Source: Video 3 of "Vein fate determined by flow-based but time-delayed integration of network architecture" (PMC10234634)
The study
The authors film vascular networks of the slime mold Physarum polycephalum, either as close-ups of single veins or as whole networks, and measure vein radius and the flow of fluid inside the veins over time.

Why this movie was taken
It is the main whole-network recording (full network specimen #1). The network was grown overnight in the dark from microplasmodia on a nutrient-free 1.5% agar plate, trimmed, and imaged after 1 h. No drug or other treatment is described. Single panel, bright field with a 1x objective, no fluorescent marker: veins look dark on a light background, and the authors use transmitted light intensity as a measure of vein radius. One image every 6 s; the printed clock (h:m:s) runs from 0:00:00 to 0:59:54. The stated scale is 5.03 µm per pixel, but this 720 by 720 file may have been resized, so that scale may not apply; there is no scale bar.

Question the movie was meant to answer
What do the individual veins, and the network as a whole, do over about an hour?

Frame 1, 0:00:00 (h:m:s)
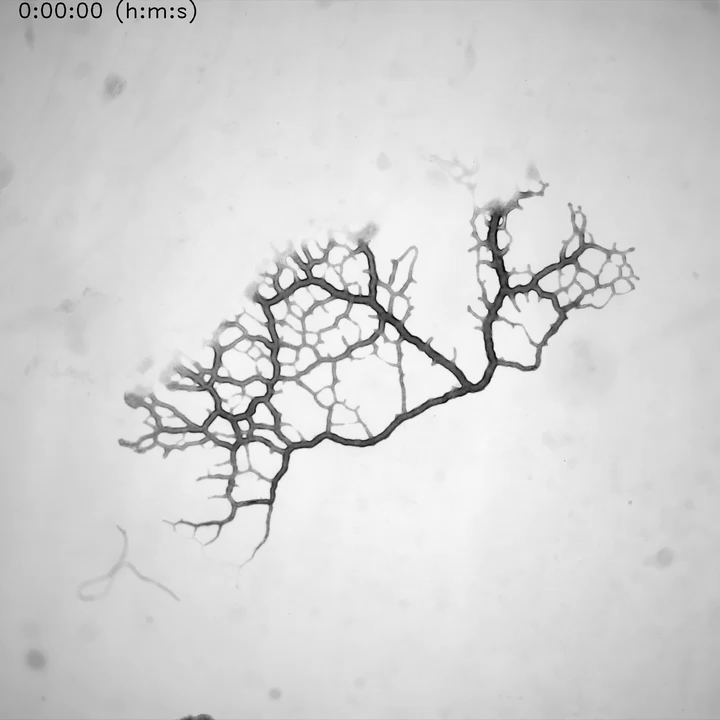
This whole network is one cell: a Physarum plasmodium, with many nuclei sharing a single cytoplasm. Each vein is a tube with a gel-like wall containing actomyosin, around fluid endoplasm. From other work, the wall contracts rhythmically every minute or two, in waves coordinated across the network, and drives the endoplasm back and forth, carrying nutrients, signals and cell mass. Over tens of minutes veins also remodel, and flow-generated shear at the wall is thought to influence whether they widen or shrink. The recording probes that slower change: with no food on the agar, which veins last, and how does each fate depend on its neighbours? Thicker veins absorb more light, so darkness reports radius.

At the start the cell is connected but uneven. A few thick veins join the larger meshed lobe to the smaller lobe through a single trunk, while much thinner veins form redundant loops inside the lobes. Diffuse, fan-like margins on the outer side of the larger lobe are probably advancing or recently active fronts. Elsewhere, short dead-end stubs and tapering tails opposite those fronts could be retracting or sprouting. The faint, separate looped strand is probably a slime trail or an abandoned fragment. One frame cannot show contraction, flow or direction of change.

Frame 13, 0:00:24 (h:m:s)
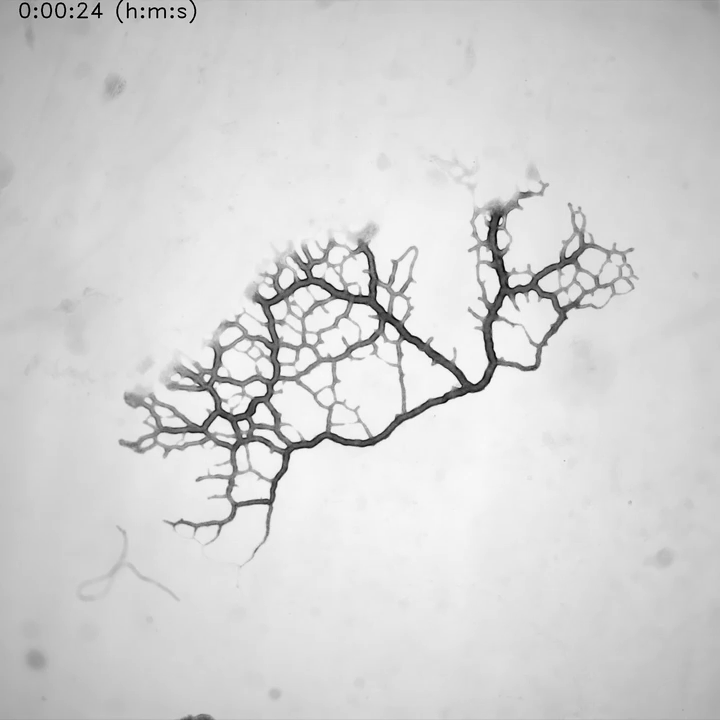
The cell holds its architecture over these 24 s, but the endoplasm inside it is already shifting, as expected if its contractile walls squeeze in one place and relax in another. No vein visibly breaks, joins or sprouts, and the fan-like margins hold their positions. That fits the separation of timescales known from other work: this interval is only part of one contraction cycle, whereas lasting growth or loss of veins takes many minutes.

Filling is local. The feeder to the outermost front absorbs about a fifth more light, and the tip of the tail's side branch fills until it absorbs about twice as much as at the start. The stalk behind the smaller lobe's terminal front pales slightly instead. The finest threads of the tail have not faded, so nothing yet shows retraction there. Flow itself cannot be seen, so where the tip's endoplasm came from is open, and a single filling does not establish a rhythm.

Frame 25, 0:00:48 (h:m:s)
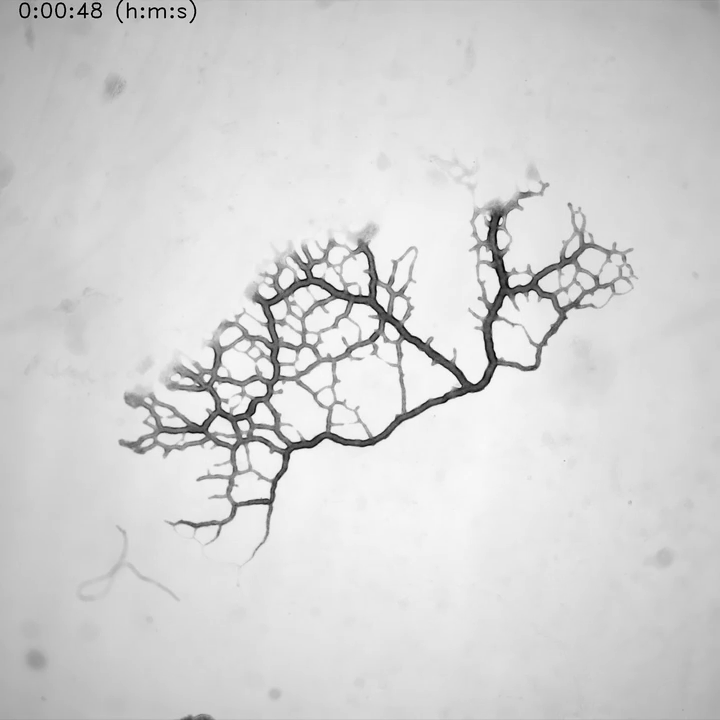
The cell is still holding its network: over these 24 s no vein clearly joins or breaks, the trunk still links both lobes, and the fan-like fronts have not measurably advanced. Within that fixed frame the endoplasm is redistributing. The outermost front's lower finger and its feeder fill further, while the dense mesh behind them and the tail's thick inner vein pale slightly. Such opposed changes over less than one expected cycle are what rhythmic wall contraction would produce; they are too few to give a phase or a flow direction for the whole cell.

In the tail's side branch, the tip that had filled peaked at about 30 s and is now emptying, while the stretch just behind it grows darker. The swelling has therefore moved inward along the branch, probably as a contraction wave pushing endoplasm from the dead end toward the network. The finest threads beyond it hardly change, so this could still be ordinary sloshing rather than the start of a retraction.

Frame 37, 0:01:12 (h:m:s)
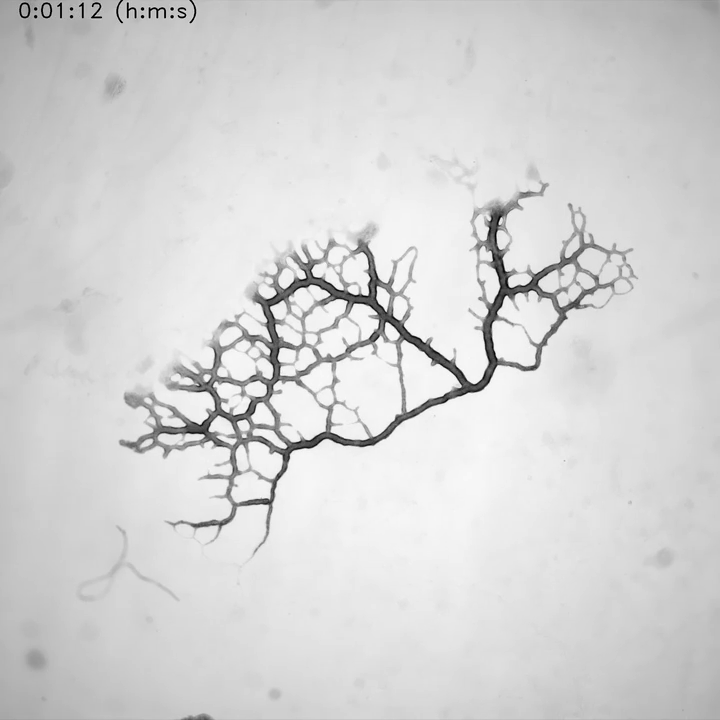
The cell is shifting endoplasm locally within an otherwise fixed network. Where the feeder to the outermost front meets the mesh of the larger lobe, the vein has become darker and thicker, while a short, dark connecting segment deeper in the mesh has thinned and paled by nearly a fifth. The larger lobe's main arc is also filling, by about a tenth. Opposite changes in nearby veins over about 24 s are what rhythmic wall contraction would produce, with one stretch squeezing while another fills. Flow itself is unseen, and a single swing does not establish a period, so I would not call any of these changes lasting growth or shrinkage.

In the tail, the dark swelling in the side branch has moved on to its middle, away from the tip. The small terminal loops now fade clearly for the first time, losing about a quarter of their darkness. Endoplasm is probably being drawn inward from the dead ends, though at 72 s this could still be one half of a cycle. The trunk and fronts hold their positions, and no connection is clearly lost.

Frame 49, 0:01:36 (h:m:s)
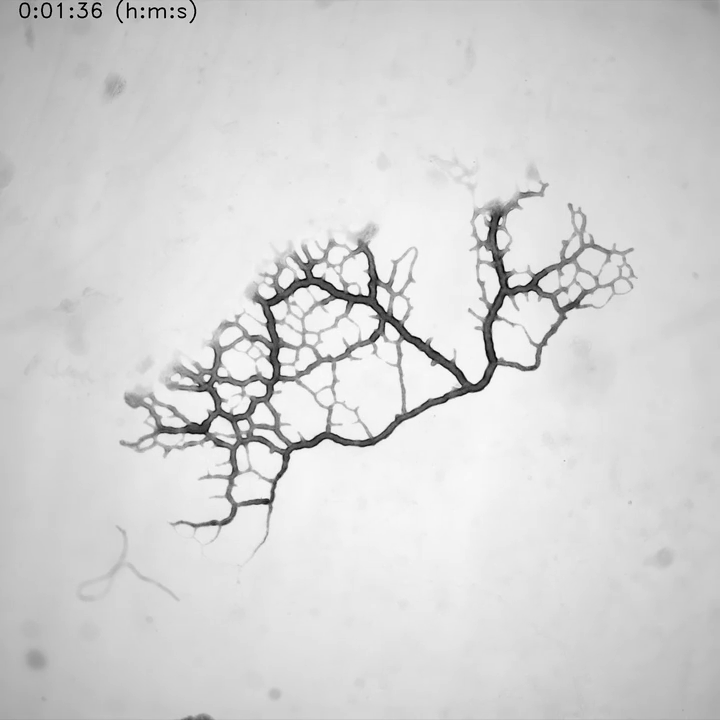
The outer margin of the larger lobe empties abruptly in one place while its main supply stays full. The lower finger of the outermost front, with its small loop, stays filled until about 1:18 and then loses nearly half its darkness within 18 s, yet the adjacent feeder remains thick and dark to its junction with the mesh, and the main arc goes on filling. Probably the finger's wall is contracting and pushing endoplasm back into the network, or local pressure has dropped; flow direction remains unseen. The front's outline barely moves, so this looks like the draining half of a contraction cycle rather than withdrawal. Refilling within about a minute would support that.

In the tail, the swelling of the side branch has reached its root as a dark, bulging stretch, while the tip behind it pales and seems slightly shorter. The fine terminal loops and the other tail thread empty in the same interval. An inward-travelling swelling that leaves the ends paler favours retraction driven by contraction waves, though one wave cannot exclude refilling in the next. The trunk and main loops persist, with no clear lost connection.

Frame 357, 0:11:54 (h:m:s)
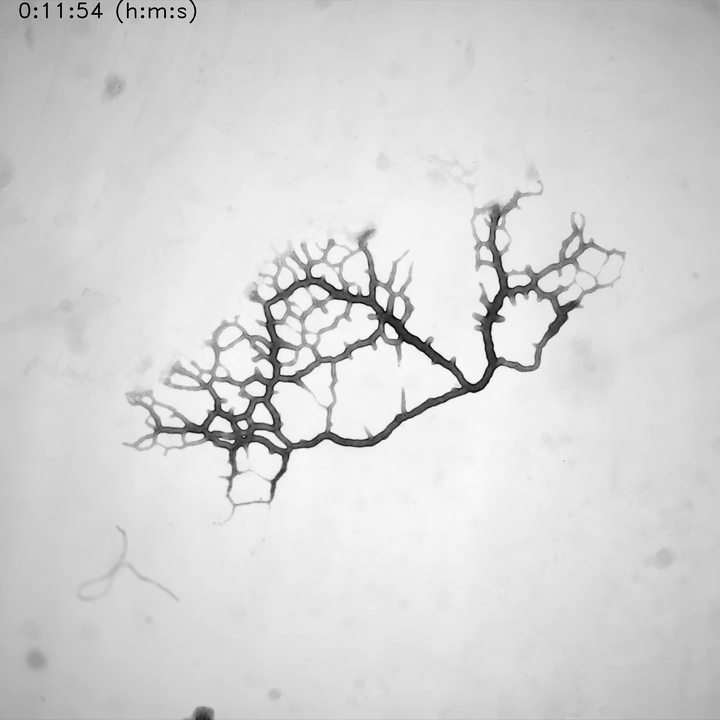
The cell is pruning its network from the dead ends inward and from its thinnest loops. In the tail, the terminal threads and even the thick, dark side branch behind them have almost gone, leaving a thinner remnant of the loop. Repeated dark swellings travelled along this branch toward the network, about one per contraction cycle, each starting closer to the root as the tip withdrew. Loss over many cycles is retraction, and contraction waves probably emptied the branch.

Inside the larger lobe, the long bridge across the central loop has broken into two facing stubs, and several fine interior veins have vanished. The smaller lobe has lost the strand crossing its loop and part of its outer mesh. Low flow, and so low wall shear, probably let these tubes shrink, though flow is unseen.

The trunk and main arcs persist, although the upper arc swelled by about half in the first five minutes and has since fallen back. The smaller lobe's outer vein has roughly doubled in darkness and the junction above the tail is about a third fuller, so recovered endoplasm is probably being rehoused there. The fronts are not yet receiving it: they have not advanced and together hold about a fifth less than at the start. Many short stubs on surviving veins are remnants of lost branches. The detached strand is unchanged, consistent with inert slime.

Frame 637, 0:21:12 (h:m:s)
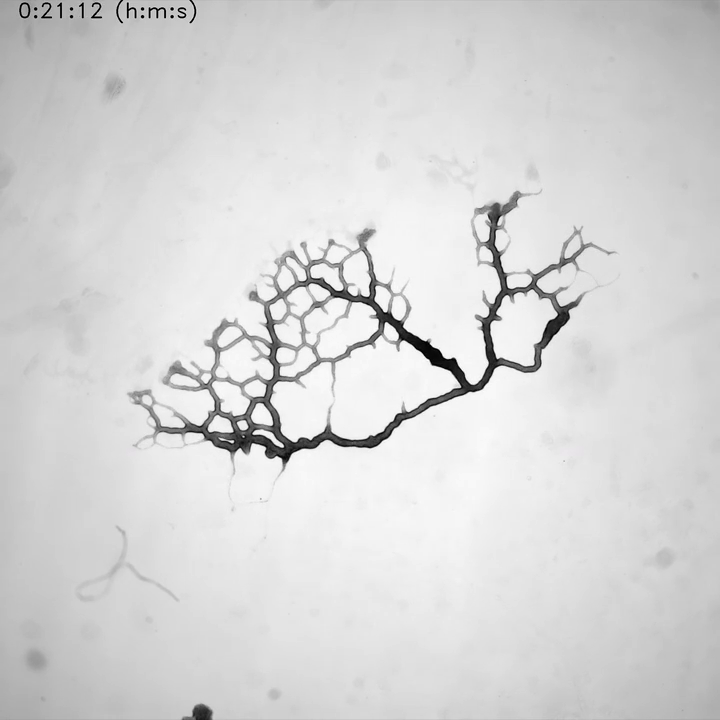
The cell is concentrating its mass into a few veins while the tail and fine loops empty. The tail loop has collapsed to pale threads, perhaps little more than slime sheath, as the junction above it has become thick and lumpy. The larger lobe's upper arm has swollen strongly just before the trunk, as has the outer vein of the smaller lobe. Both stay swollen through a full contraction cycle, so this is net accumulation rather than a filling phase. Their uneven bulges, beside much narrower neighbours, suggest stored endoplasm as well as any shear-driven widening.

Thick veins are not automatically safe: the upper arc farther from the trunk and the smaller lobe's inner vein have both thinned. The remaining bridge across the central loop is now a thread, one of its side links is gone, and the smaller lobe's outer mesh has opened into dead ends. Less flow through these paths would lower wall shear and favour shrinkage, though flow remains unseen. Several front tips have condensed into knobs without advancing.

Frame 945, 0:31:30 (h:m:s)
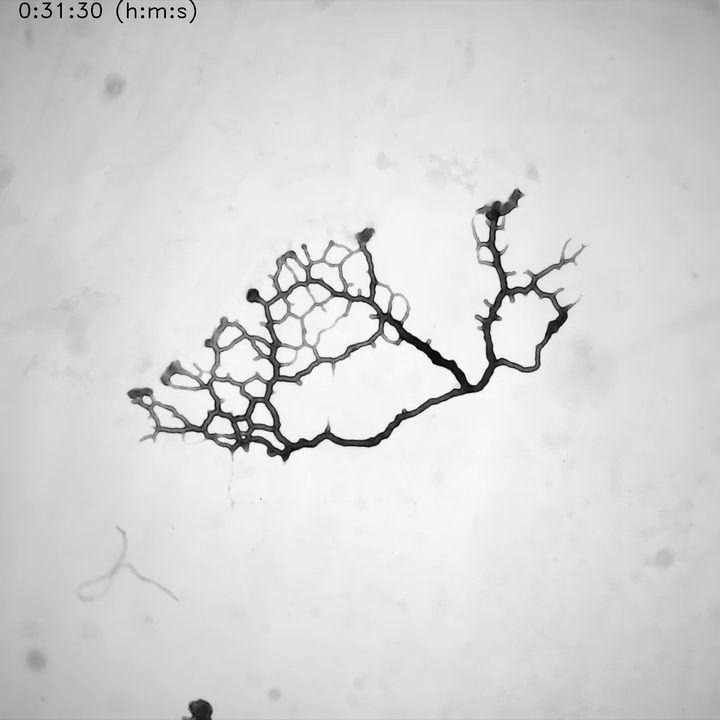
The cell is moving mass out of the swollen veins and into its front tips, so the swellings now look like temporary reservoirs. The lumpy junction above the tail has lost about a fifth of its darkness and resolved into separate veins, the smaller lobe's outer vein has lost about a quarter, and the upper arm before the trunk is narrower and more even, though still more than twice as dark as at the start. Over the same minutes the main front tips have gained: the uppermost front, the outermost fronts and the round knob beside the main arc each absorb some 40 to 50% more light averaged over several contraction cycles, and the smaller lobe's terminal front about a fifth more. Each also brightens and darkens within a cycle, so the filling is rhythmic pumping with a net gain.

The oblique vein under the inner mesh has thickened, as has the stalk feeding the uppermost front. Both probably carry more flow now, which would fit shear-driven widening, though flow is unseen.

Pruning continues: the last bridge across the central loop has snapped, leaving short spikes, the tail is down to a beaded trace, and the smaller lobe has lost its outer mesh and a small loop. The tips have thickened but their outlines have hardly moved, so this is filling rather than advance.

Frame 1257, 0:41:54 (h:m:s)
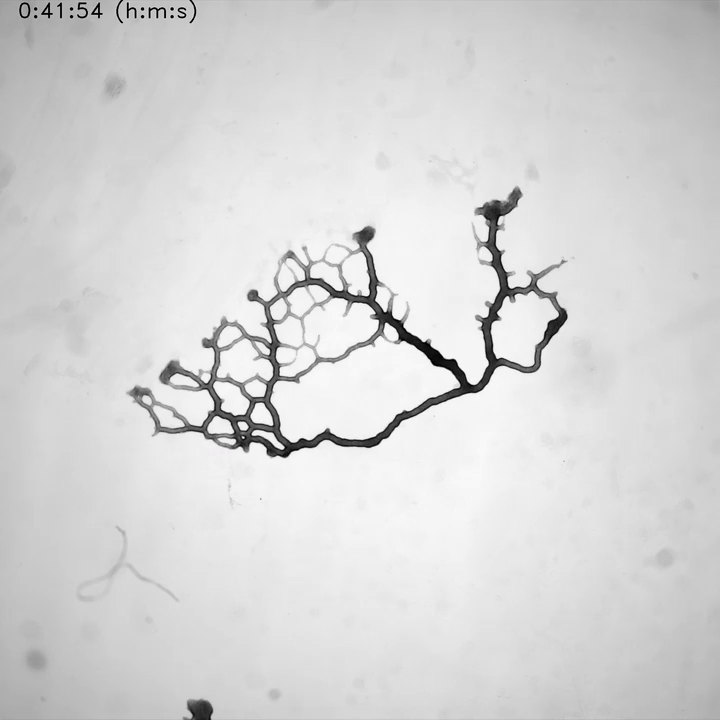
The cell keeps loading its fronts while one of two parallel routes across the larger lobe declines. Averaged over contraction cycles, the uppermost front absorbs about 60% more light than ten minutes earlier, and the smaller lobe's terminal front about a third more; the upper stretch of the vein leading to the terminal front has widened too. The two lobes now fill alternately, one swelling as the other empties with a cycle of about 100 s, so endoplasm is probably shuttling through the trunk, though flow is unseen.

The oblique vein under the inner mesh has lost about two fifths of its darkness and become thin and pale, so its earlier widening was temporary. The upper arc beside it is only about a tenth fuller, no more than it varies within a cycle, so a transfer of flow to the arc, with lower shear in the oblique vein, is a guess; simple emptying could also explain it.

Pruning continues: the diagonal strand in the inner mesh has snapped, leaving stubs at both ends, and the small side loop by the upper arm has opened. The smaller lobe's forked branch has shrunk to a short thread, and the upper side of its loop has thinned. Spikes along the lower arc have been absorbed. The round knob beside the main arc has shrunk by about a fifth, so not every tip gains. The trunk and thick upper arm persist.

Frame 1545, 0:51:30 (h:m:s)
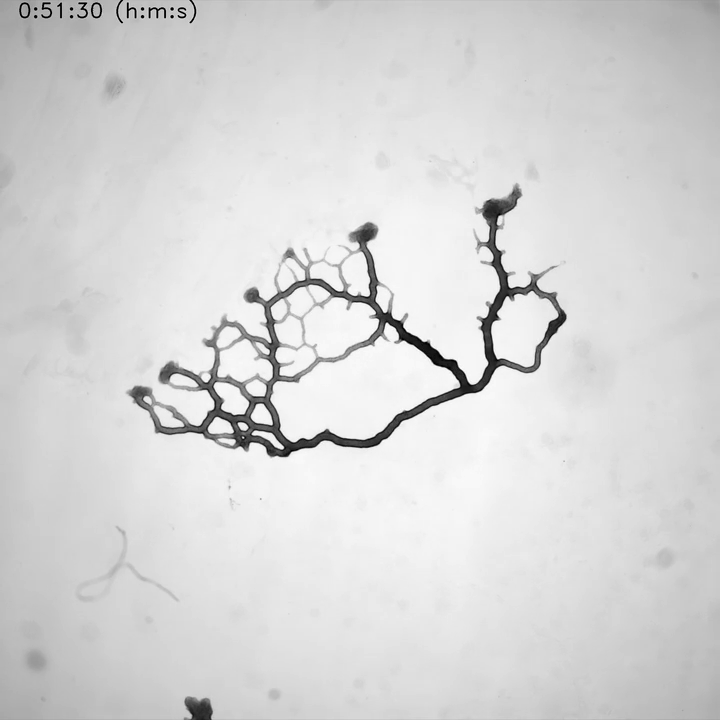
The cell continues to load its fronts, while pruning slows and falls mostly on fine side structures. Averaged over contraction cycles, the uppermost front absorbs about 40% more light than ten minutes earlier, and the smaller lobe's terminal front and the looped finger of the outer margin about a quarter more. The round knob beside the main arc has also recovered, so that store can refill as well as empty. The upper arm and the smaller lobe's outer vein are both slimmer by about a tenth and may have supplied some of this endoplasm. The front outlines have crept outward only slightly, so the gain is mainly thickening.

Along the smaller lobe's upper stalk, the little side loop has opened into stubs; the curved thread beside the larger lobe's upper arm is down to a stub, and a small loop on the arm's inner side has opened. The delicate outer mesh under the uppermost front has faded further, and several spikes have shortened, so dead ends are probably being resorbed into the veins that bear them.

The oblique vein stays thin but has not broken after nearly ten minutes, even though the upper arc has also slimmed a little. Its filling still varies within a contraction cycle, so it probably keeps some flow, and shrinkage need not mean rapid collapse.

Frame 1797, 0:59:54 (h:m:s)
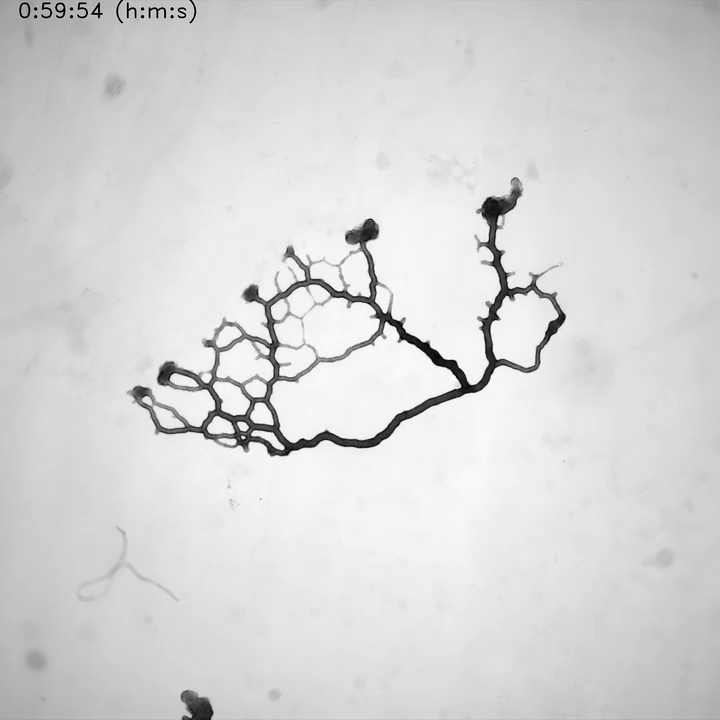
The cell is still feeding its leading tips, and two of them are creeping outward, while it prunes behind them. The uppermost front gains about another quarter in light absorption and its side lobe has filled out; the smaller lobe's terminal tip has rounded and edged outward. Both have moved only about one vein width since 0:21:12, so they are slow pseudopodial advances supplied with endoplasm rather than established migration. The looped finger of the outer margin looks fuller than in the previous view, but its cycle average has barely changed, so that difference is mostly contraction phase.

Behind them, an outer loop above the main arc has opened, leaving a small knob on one stalk beside a dead-end thread, and the outer mesh under the uppermost front has opened as well. The cross-thread above the oblique vein is nearly gone, the smaller lobe's lower return vein has thinned, and its forked branch is now a wisp. Recovered mass may help feed the fronts, but flow is unseen.

The trunk, upper arm and main arc persist, as does the thin oblique vein. Over the hour, dead ends and redundant loops were lost most readily, while some larger veins swelled or thinned reversibly.

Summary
The whole network is one multinucleate cell whose contractile vein walls drive endoplasm between regions, with a cycle of about 100 s that is measurable throughout the hour. Its total light absorption, a proxy for mass, stays within about 2% when averaged over cycles, so the cell relocated its mass rather than gaining or losing it. Over the same hour the length of visible veins fell by about half and enclosed loops from about sixty to about twenty. First, contraction waves travelled inward along the tail and emptied it, and by 0:11:54 bridges and outer meshes were breaking. The fronts drained slightly in this phase. Next, between about 0:16 and 0:24, the lower arc, the tail junction, the smaller lobe's outer vein and the upper arm swelled as reservoirs. From about 0:22 these partly emptied while the fronts filled, from about 6% of the cell's absorption at 0:12 to 17% at the end, with slow outward creep of two tips. In the last half hour the two lobes tended to fill alternately, probably shuttling endoplasm through the trunk. Flow was not visible, so shear-driven remodelling remains an inference from other work.

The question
Partly answered. Individual veins follow different fates: tail veins and central bridges vanish; the oblique vein swells twice, then shrinks without breaking; the upper arm swells about fourfold near the trunk and keeps over half of that; the lower arc thins, doubles by about 0:17 and settles above its starting size. Compare 0:00:00, 0:11:54, 0:21:12, 0:41:54 and 0:59:54. Initial thickness does not decide fate, since dark tail veins disappeared while thin loops elsewhere survived. The network becomes coarser but its backbone through trunk and lower arc never breaks. A second, larger network from the same study also lost about a quarter of its vein length while its total absorption fell only 2 to 3%, so coarsening is not peculiar to this cell; continuous pruning and reinforcement is also reported on other substrates (PMC7810851). The movie does not show why each vein differs, because flow, shear and pressure are not measured, and darkness varies within each contraction.

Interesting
1. The tail empties by inward waves. In its side branch, dark swellings start near the tip and travel to the root about once per cycle, each beginning closer in. Retraction may be peristaltic pumping with poor refilling rather than passive collapse. The waves are clear, the mechanism is a guess. Track endoplasm particles in a retracting branch, with and without actomyosin inhibition.

2. Reservoirs fill and empty in order. The tail junction and lower arc peak near 0:18, the smaller lobe's outer vein near 0:20 and the upper arm near 0:24; the outer vein then loses about two fifths while the fronts grow steadily. Recovered mass may wait in soft-walled veins until fronts can accept it. Fairly sure of the order, unsure of the cause. Map wall stiffness and lost against gained volume.

3. A dark, lobed, pulsating mass enters from beyond the tail and grows into view by 0:59:54, probably another plasmodium. Tail retraction could be avoidance, but it began when little of the mass was visible, and clone-mates on neutral agar are reported to fuse readily (PMC7810851), so I have low confidence in a link. Repeat with and without a neighbour.

